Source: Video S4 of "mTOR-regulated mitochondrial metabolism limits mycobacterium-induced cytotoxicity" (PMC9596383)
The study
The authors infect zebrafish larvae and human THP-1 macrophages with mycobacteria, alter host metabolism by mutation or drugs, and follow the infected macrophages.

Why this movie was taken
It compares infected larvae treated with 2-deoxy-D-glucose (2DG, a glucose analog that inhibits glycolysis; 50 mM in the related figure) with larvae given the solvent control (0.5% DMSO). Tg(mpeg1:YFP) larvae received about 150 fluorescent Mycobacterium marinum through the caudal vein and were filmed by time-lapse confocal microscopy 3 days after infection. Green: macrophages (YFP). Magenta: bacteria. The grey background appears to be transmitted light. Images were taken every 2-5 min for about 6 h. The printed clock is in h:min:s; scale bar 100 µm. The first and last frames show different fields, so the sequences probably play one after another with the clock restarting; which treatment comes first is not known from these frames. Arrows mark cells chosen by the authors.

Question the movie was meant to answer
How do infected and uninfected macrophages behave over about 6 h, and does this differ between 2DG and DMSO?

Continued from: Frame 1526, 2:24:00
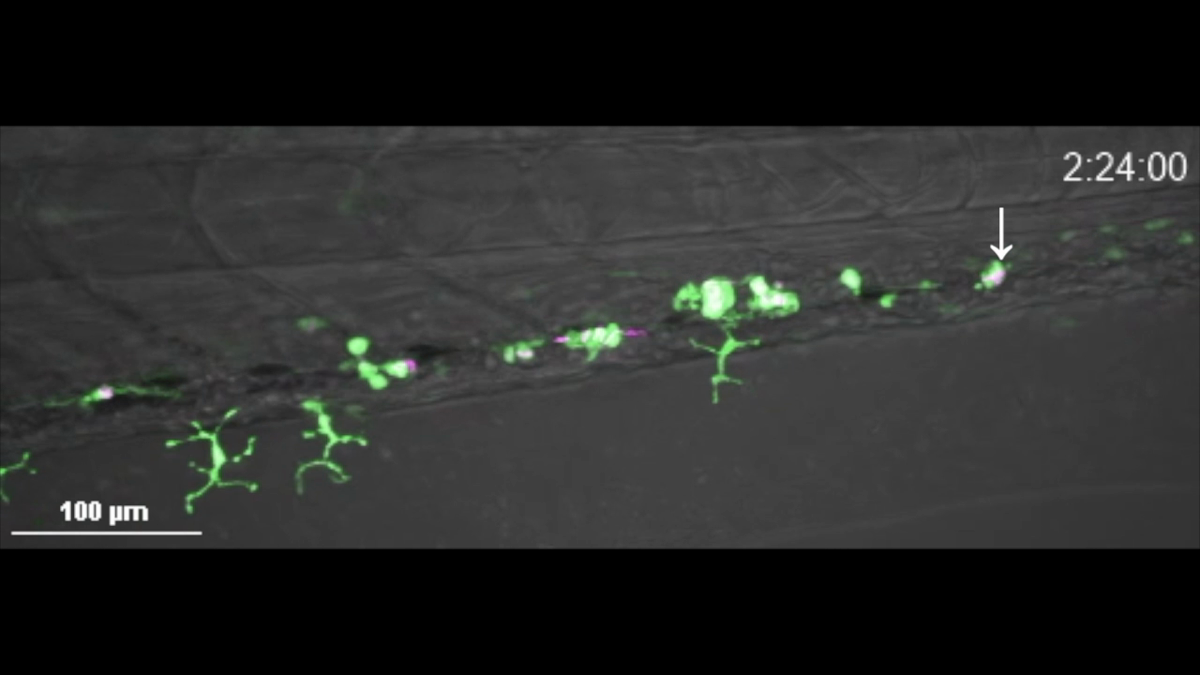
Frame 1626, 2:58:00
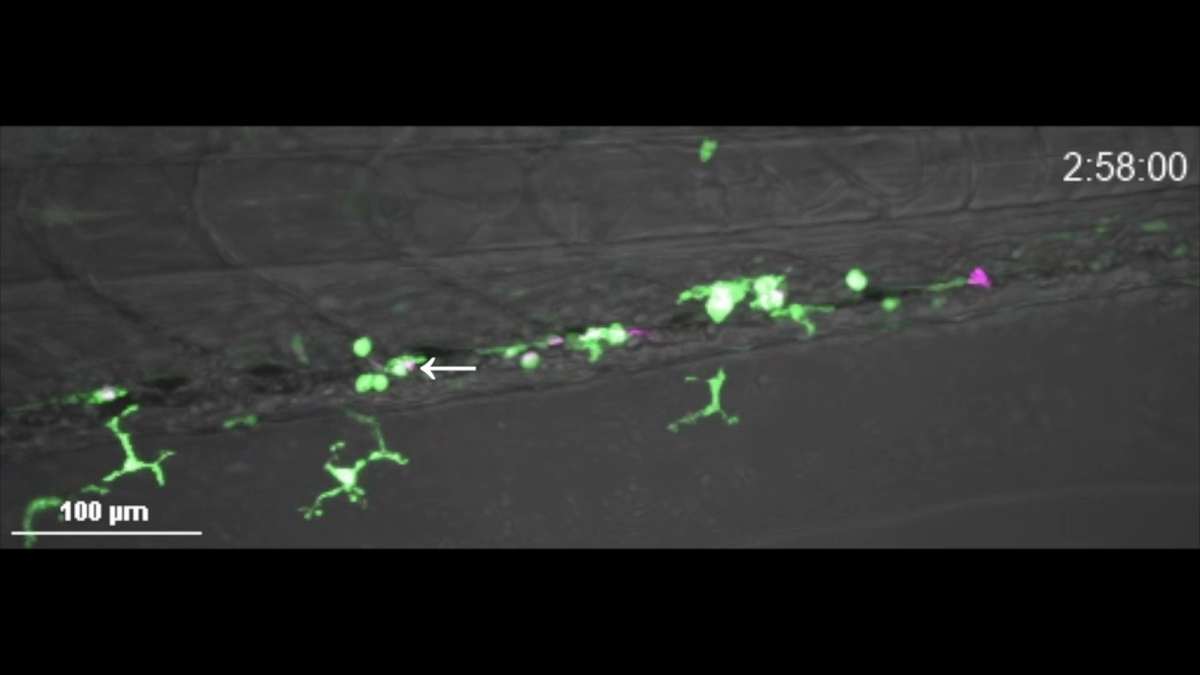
Under 2DG, the blebbing macrophage finishes breaking down and leaves its bacteria exposed. At 2:24 dim YFP still surrounded them, but by 2:26 only small YFP-bright fragments remain beside the clump, and by 2:30 these have gone while the bacteria stay sharp. In other zebrafish larvae without metabolic block, such dying hosts were engulfed by neighbours, typically about 15 minutes after caspase activation (PMC12893048); here the clump stays bare for the rest of this interval. A thin YFP-positive process touches it as early as 2:42 and still reaches it at 2:58, which looks like probing rather than uptake.

The group marked first is arrowed again. It separates into three smooth, bright round bodies beside an infected macrophage that becomes granular and spiky from about 2:46, with bacteria showing through. This resembles the start of the earlier breakdown, but YFP persists, so death is not established there.

Uninfected macrophages keep moving: two in the fin extend long arms that meet near 2:30, then part, one ending about 45 µm away from its start. The large cluster sends out branches, so loss of viability remains selective rather than general. That fits infection and glycolytic block acting together, with one field per treatment.

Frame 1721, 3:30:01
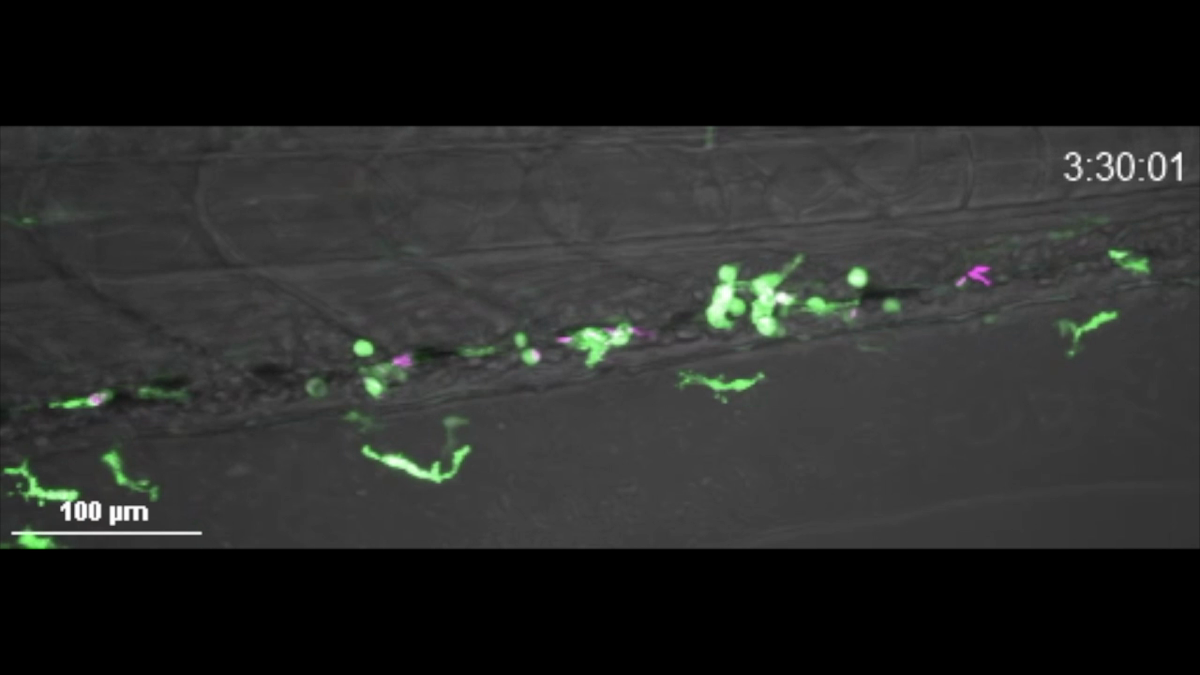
Under 2DG, the newly arrowed infected macrophage now probably dies. Its granular YFP breaks up between 2:58 and 3:04, leaving a faint haze over a bacterial clump that stays sharp and in place, and by 3:20 the clump is bare. With the earlier losses, this fits infected cells failing selectively, though withdrawal of the host is possible. Two neighbouring round bodies join, bleb briefly, and become one elongated, shape-changing body by 3:08. A dim, ring-like YFP body appears nearby by 3:18; it could be a vacuolated or swollen dying cell, or a neighbour bending around remnants.

The bacteria exposed by the blebbing macrophage remain without a clear host. The YFP-positive process withdraws by 3:02, so that contact was transient, and the clump opens into a V, with a small piece separating from 3:24.

Recruitment continues: a bright rounded macrophage moves about 50 µm along the vessel from 3:08 and joins the large cluster by 3:30 (about 2.4 µm/min). A bacteria-free fin macrophage reaches the infected cell at the strip's end around 3:04, touches it and leaves by 3:16. That cell stays elongated with its bacteria, so infection under 2DG does not kill every host promptly.

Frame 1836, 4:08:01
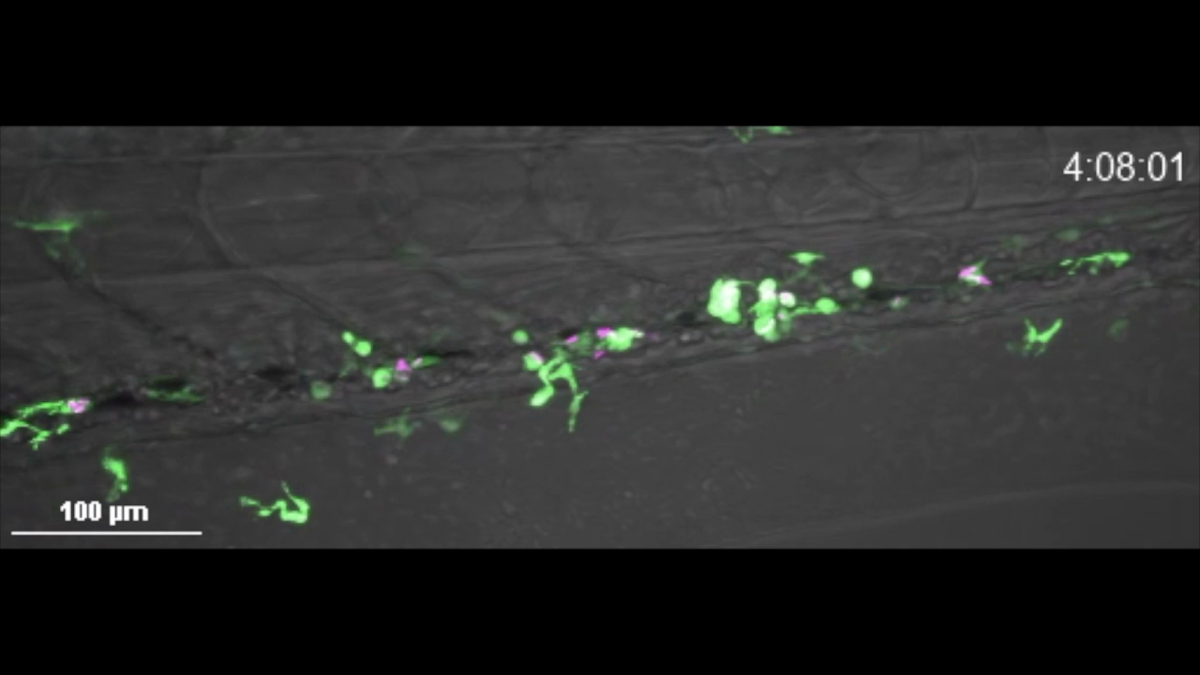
Under 2DG, exposed bacteria are finally taken up again, while another host probably fails. A rounded macrophage moves along the vessel, reaches the V-shaped clump at 4:00, overlaps it from 4:02, and by 4:06 wraps most of it in a thin YFP rim. The bacteria had been bare for about an hour and a half, so this looks like slow but real re-uptake, although fluorescence overlap alone cannot prove closure.

In the group around the elongated patch, a bright YFP-positive cell turns granular at 3:44 and has largely dimmed by 3:52, uncovering bacterial patches, one of which drops below the group. Its neighbour stays bright, so host breakdown fits, though rearranging cells could contribute.

Bacteria-free macrophages still home toward this tissue. Two fin macrophages approach the group from opposite sides: one covers about 80 µm by 3:54 (roughly 3.5 µm/min), the other about 85 µm by 4:08. Their branches meet just beneath it by 4:02, consistent with attraction to bacterial or damage signals, although the control showed such gatherings can be transient.

Where the last arrowed host was lost, a dim YFP-positive process extends along the vessel to the bacteria, fitting a neighbour's response. The large cluster rounds up but stays YFP-bright.

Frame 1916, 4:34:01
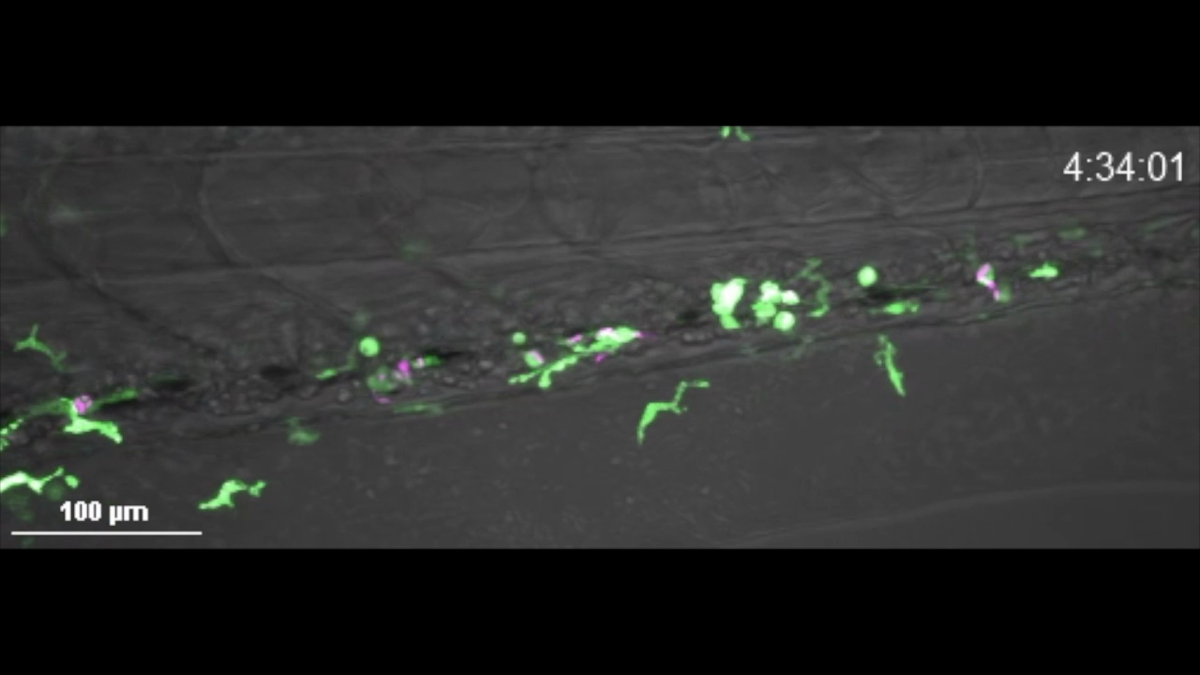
Under 2DG, another infected macrophage probably dies while engulfed bacteria stay engulfed elsewhere. In the group arrowed earlier, a rounded YFP-positive body breaks into lobes and blebs from 4:16, is still bright at 4:30, and loses its bright part by 4:32, leaving a curved bacterial strand beneath dim remnants. The round cell just above stays sharp, so membrane failure fits better than a depth shift.

The V-shaped clump keeps its YFP rim throughout, strengthening the case for re-uptake. A dim macrophage carrying a separate bacterial piece crawls about 45 µm along the vessel and joins that site by 4:26, so infected cells can still migrate and bring bacteria together.

At the strip's end, a bright branched macrophage separates from the infected cell by 4:18, leaving a dimmer host with a compact bacterial clump; overlap had probably exaggerated that host's brightness. The branched cell then extends back and touches the clump by 4:30-4:34, which could be probing or early uptake.

Beneath the elongated patch, one visitor leaves for the fin (about 55 µm) and another spreads along the vessel, so recruitment was partly transient. A fin macrophage covers about 80 µm in 26 minutes (3 µm/min), so motility is preserved.

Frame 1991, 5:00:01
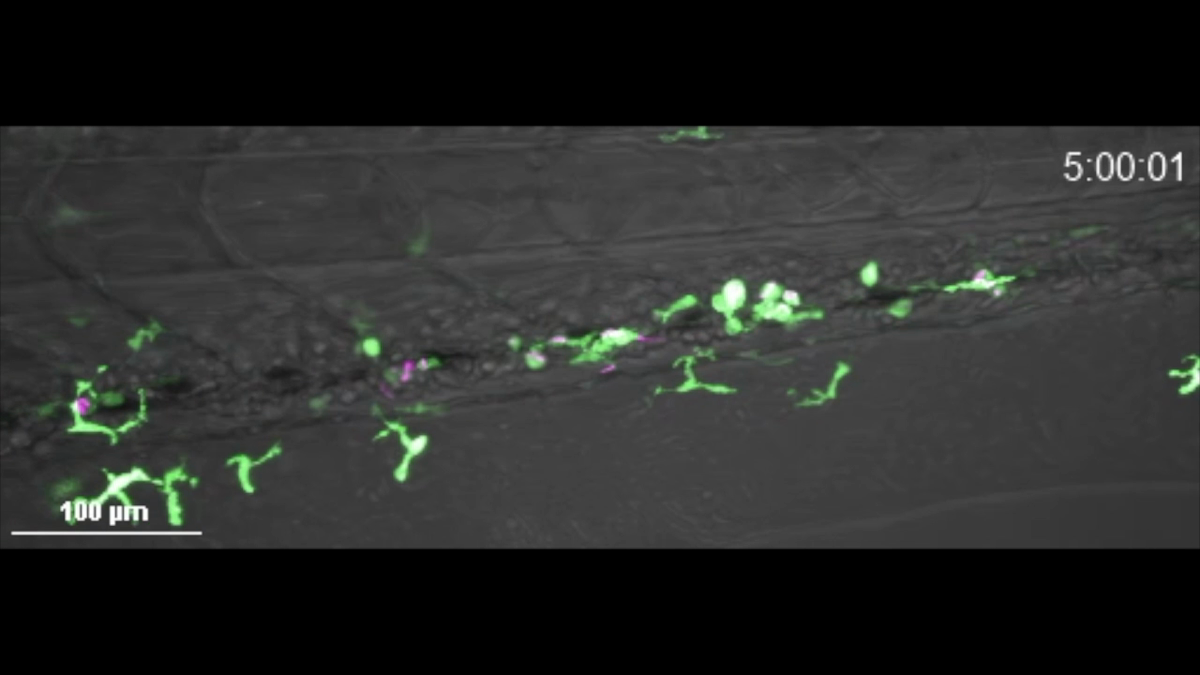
Under 2DG, living macrophages crowd around bacteria, whether bare or already taken up. The V-shaped clump stays within a dim, rounded YFP-positive body. A brighter neighbour beside it first stretches away, then turns back by 4:54 and lies across it at 4:56-5:00, so this is a second cell probing an occupied site rather than the first uptake. At the strip's end, the branched macrophage stays pressed against its clump for the whole interval and curls long arms around the site. The dim YFP there shrinks to a small body beside the clump, so the bacteria may be changing hosts.

Where the blebbing host failed at 4:32, the dim remnant beneath the strand is gone by about 4:40 and the bacterial strand stays bare, while the round cell above remains bright; this favours host death over refocusing.

One macrophage leaves the elongated-patch group after 4:42, apparently without bacteria, covering about 80 µm by 5:00 (over 4 µm/min). A bacterial piece that was already exposed beneath the group stays behind, so passing macrophages do not collect it. Fast crawling shows that macrophage energy supply has not collapsed generally.

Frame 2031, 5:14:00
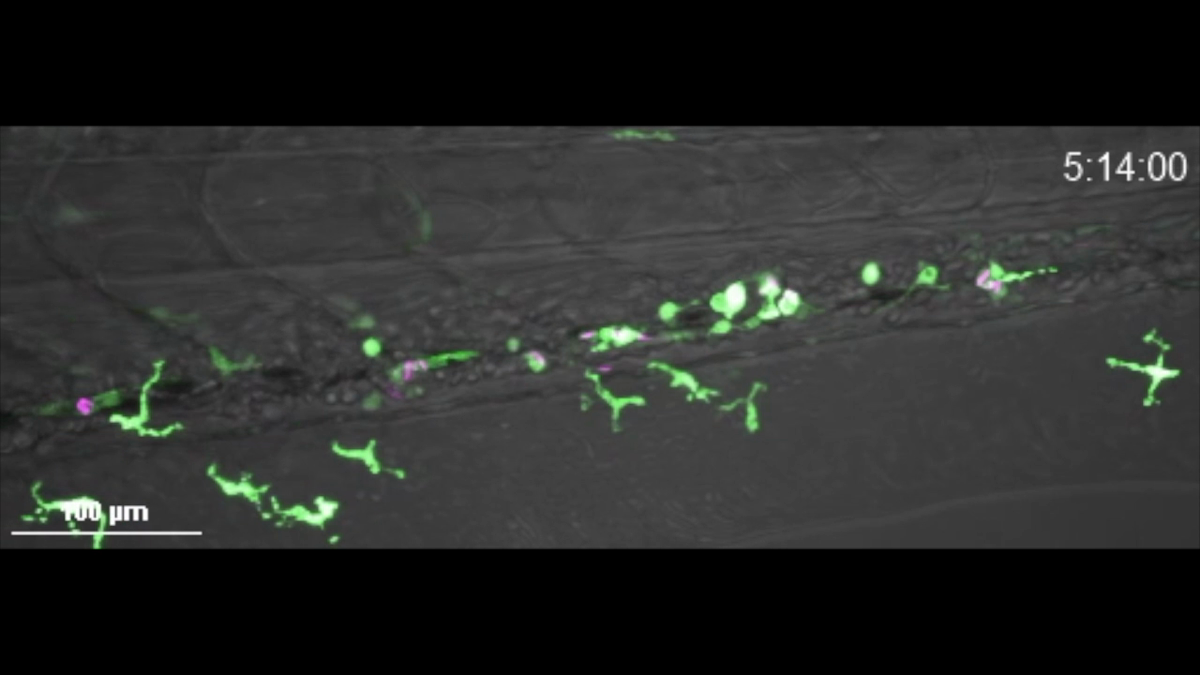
Under 2DG, macrophages visit exposed bacteria without reliably taking them up. At the strip's end, the branched macrophage keeps contact beneath its clump until about 5:10, then backs off roughly 25-30 µm by 5:14, leaving the clump compact and uncovered beside the small dim YFP body. This weakens my suggestion that the bacteria were changing hosts. At the site where the third arrowed host was lost, an elongated macrophage lies along the vessel against the bacteria by 5:14, apparently arriving from the elongated-patch group after 5:08. The V-shaped clump still lies within its dim YFP rim while the brighter visitor swings round it and stretches away.

A dim macrophage near that clump moves about 20 µm and looks ring-shaped from 5:06, then shows a thin tail. It may hold a vacuole or unlabelled cargo, so a ring need not mean death.

Two fin macrophages appear to pass in opposite directions, each covering about 65 µm (over 4 µm/min), so migration remains well powered. No new host death is clear.

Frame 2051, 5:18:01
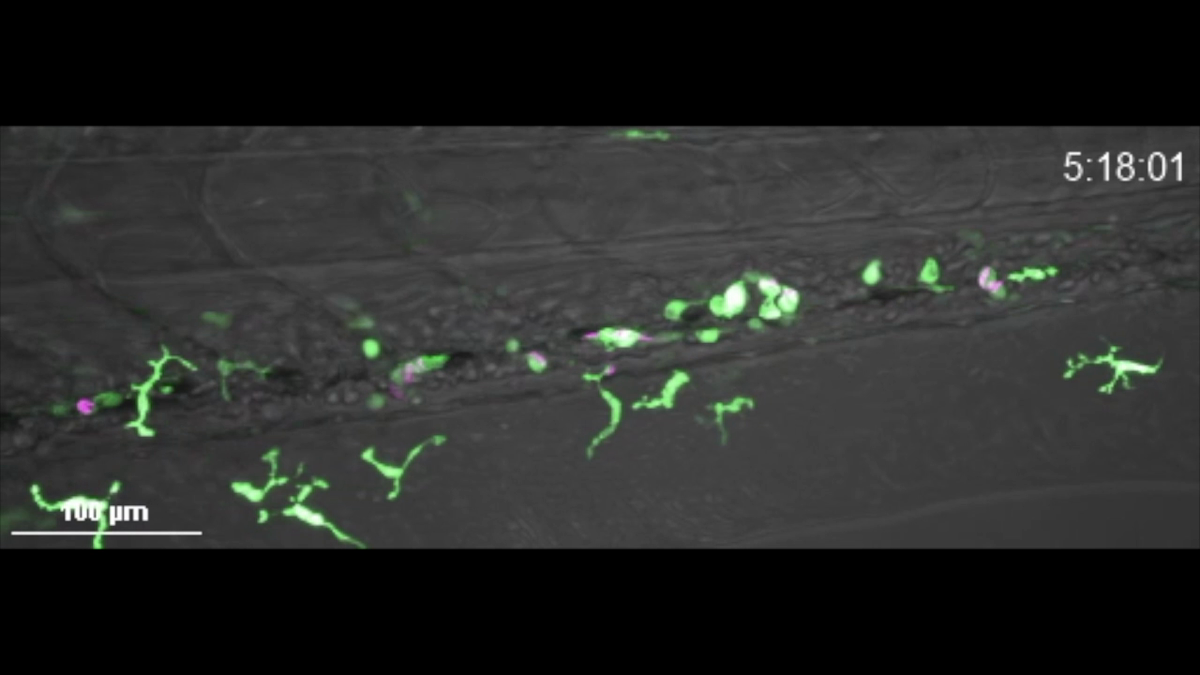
Under 2DG, a visiting macrophage disengages from the V-shaped clump while the cell that took the bacteria up stays. The stretched visitor is still joined at 5:16, but by 5:18 its bright body lies apart. The clump remains within a dimmer YFP-positive outline, with only its tail showing bare, so the uptake seen earlier still holds and the visit did not change it. Where the third arrowed host was lost, the elongated macrophage draws in its far end by about 15 µm and overlaps more of the bacteria, fitting early engulfment, though a change in depth could look similar.

The nearby ring-shaped macrophage narrows to a teardrop but keeps a dark, unlabelled spot inside, probably a vacuole or other unlabelled cargo. Its changing outline and tail mark it as a living cell.

At the strip's end, the branched macrophage stretches across the vessel instead of returning to its clump. Fin macrophages rebuild long arms within four minutes, so actin remodelling remains well powered. No new host death is clear.

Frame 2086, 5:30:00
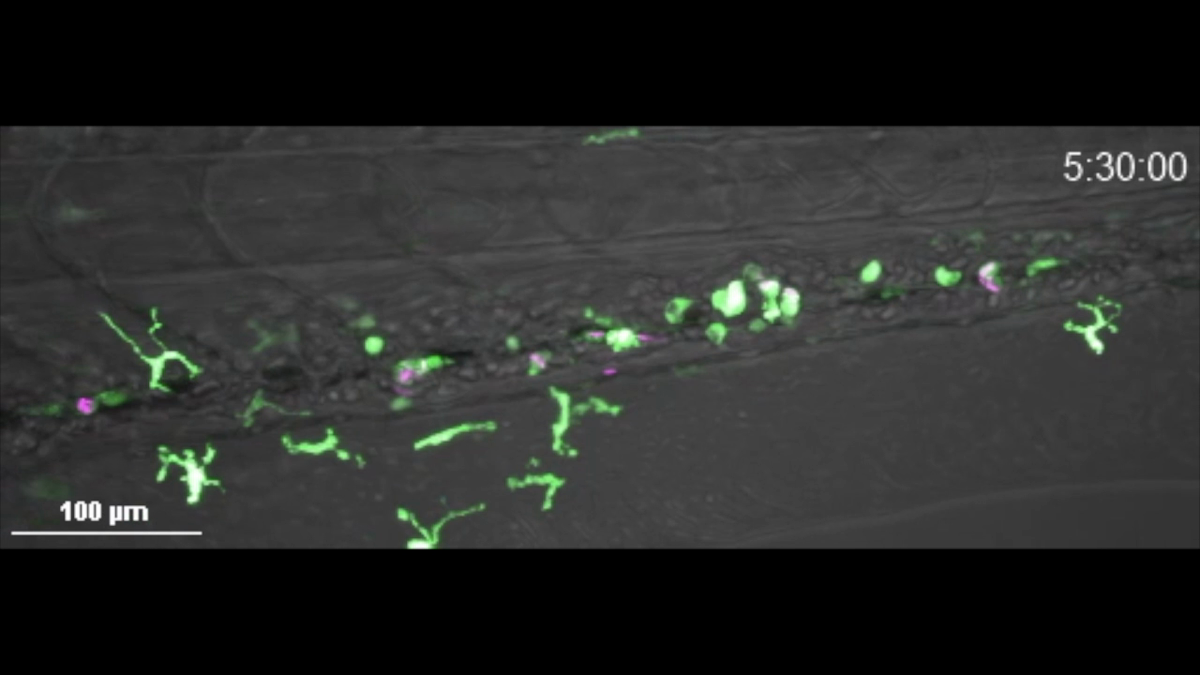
Under 2DG, another infected macrophage shows strain while its bacteria-free neighbours stay agile. The small rounded host between the third arrowed site and the elongated-patch group keeps a full YFP outline until 5:28; at 5:30 the outline is smaller and lopsided, with YFP drawn to one side and part of the bacteria showing. A branched fin macrophage stretches an arm up to this site at 5:26 and has withdrawn by 5:30. That could be probing of a failing neighbour, but part of the change may be the visitor's arm or a rotation of the host.

Contact again does not secure uptake. Another macrophage's arm overlaps a small bacterial piece beneath the elongated patch at 5:16-5:18, pulls away by 5:22 and leaves it behind. At the strip's end, the branched macrophage extends a roughly 40 µm process away from the still-exposed clump. The V-shaped clump stays partly inside its YFP-positive host, with its tail bare.

What appears to be one fin macrophage covers about 60 µm in 12 minutes (5 µm/min), so glycolytic block has not crippled migration.

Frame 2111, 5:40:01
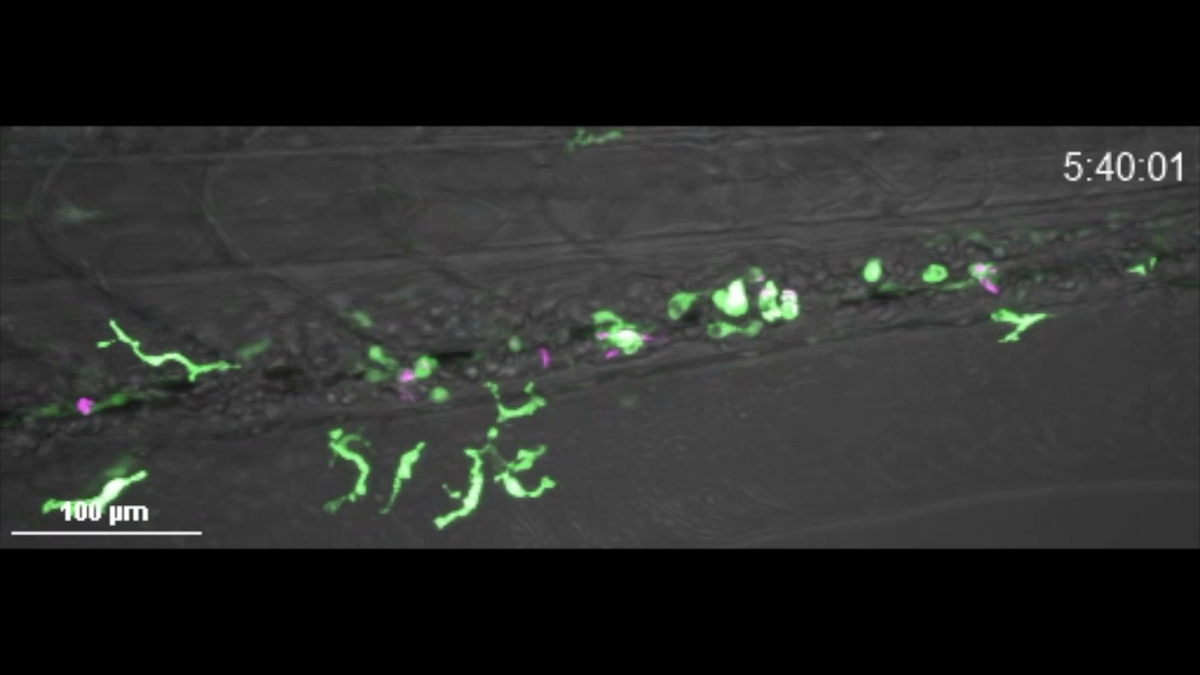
Under 2DG, the small infected host left of the elongated-patch group now appears lost. A YFP-positive body still holds its bacteria through 5:36, rounded again at the last moment, and by 5:38 it has gone within a single two-minute step, leaving a bare, thin bacterial crescent. Nearby YFP stays sharp, which favours host breakdown, though the host could have moved away or out of focus.

Where the third arrowed host was lost, the elongated macrophage rounds up beside its bacteria instead of enclosing them, weakening my early-engulfment reading. The round macrophage above, still until 5:34, elongates and sends a process toward the site by 5:40, so rounding did not mark it as dying.

The bacterial piece beneath the elongated patch shifts roughly 10 µm toward the group after 5:34, perhaps drawn in by a macrophage.

Bacteria-free fin macrophages gather below these sites, and one reaches the vessel's ventral edge near the bare crescent without touching it. They rebuild their arms within minutes, so their motility remains intact.

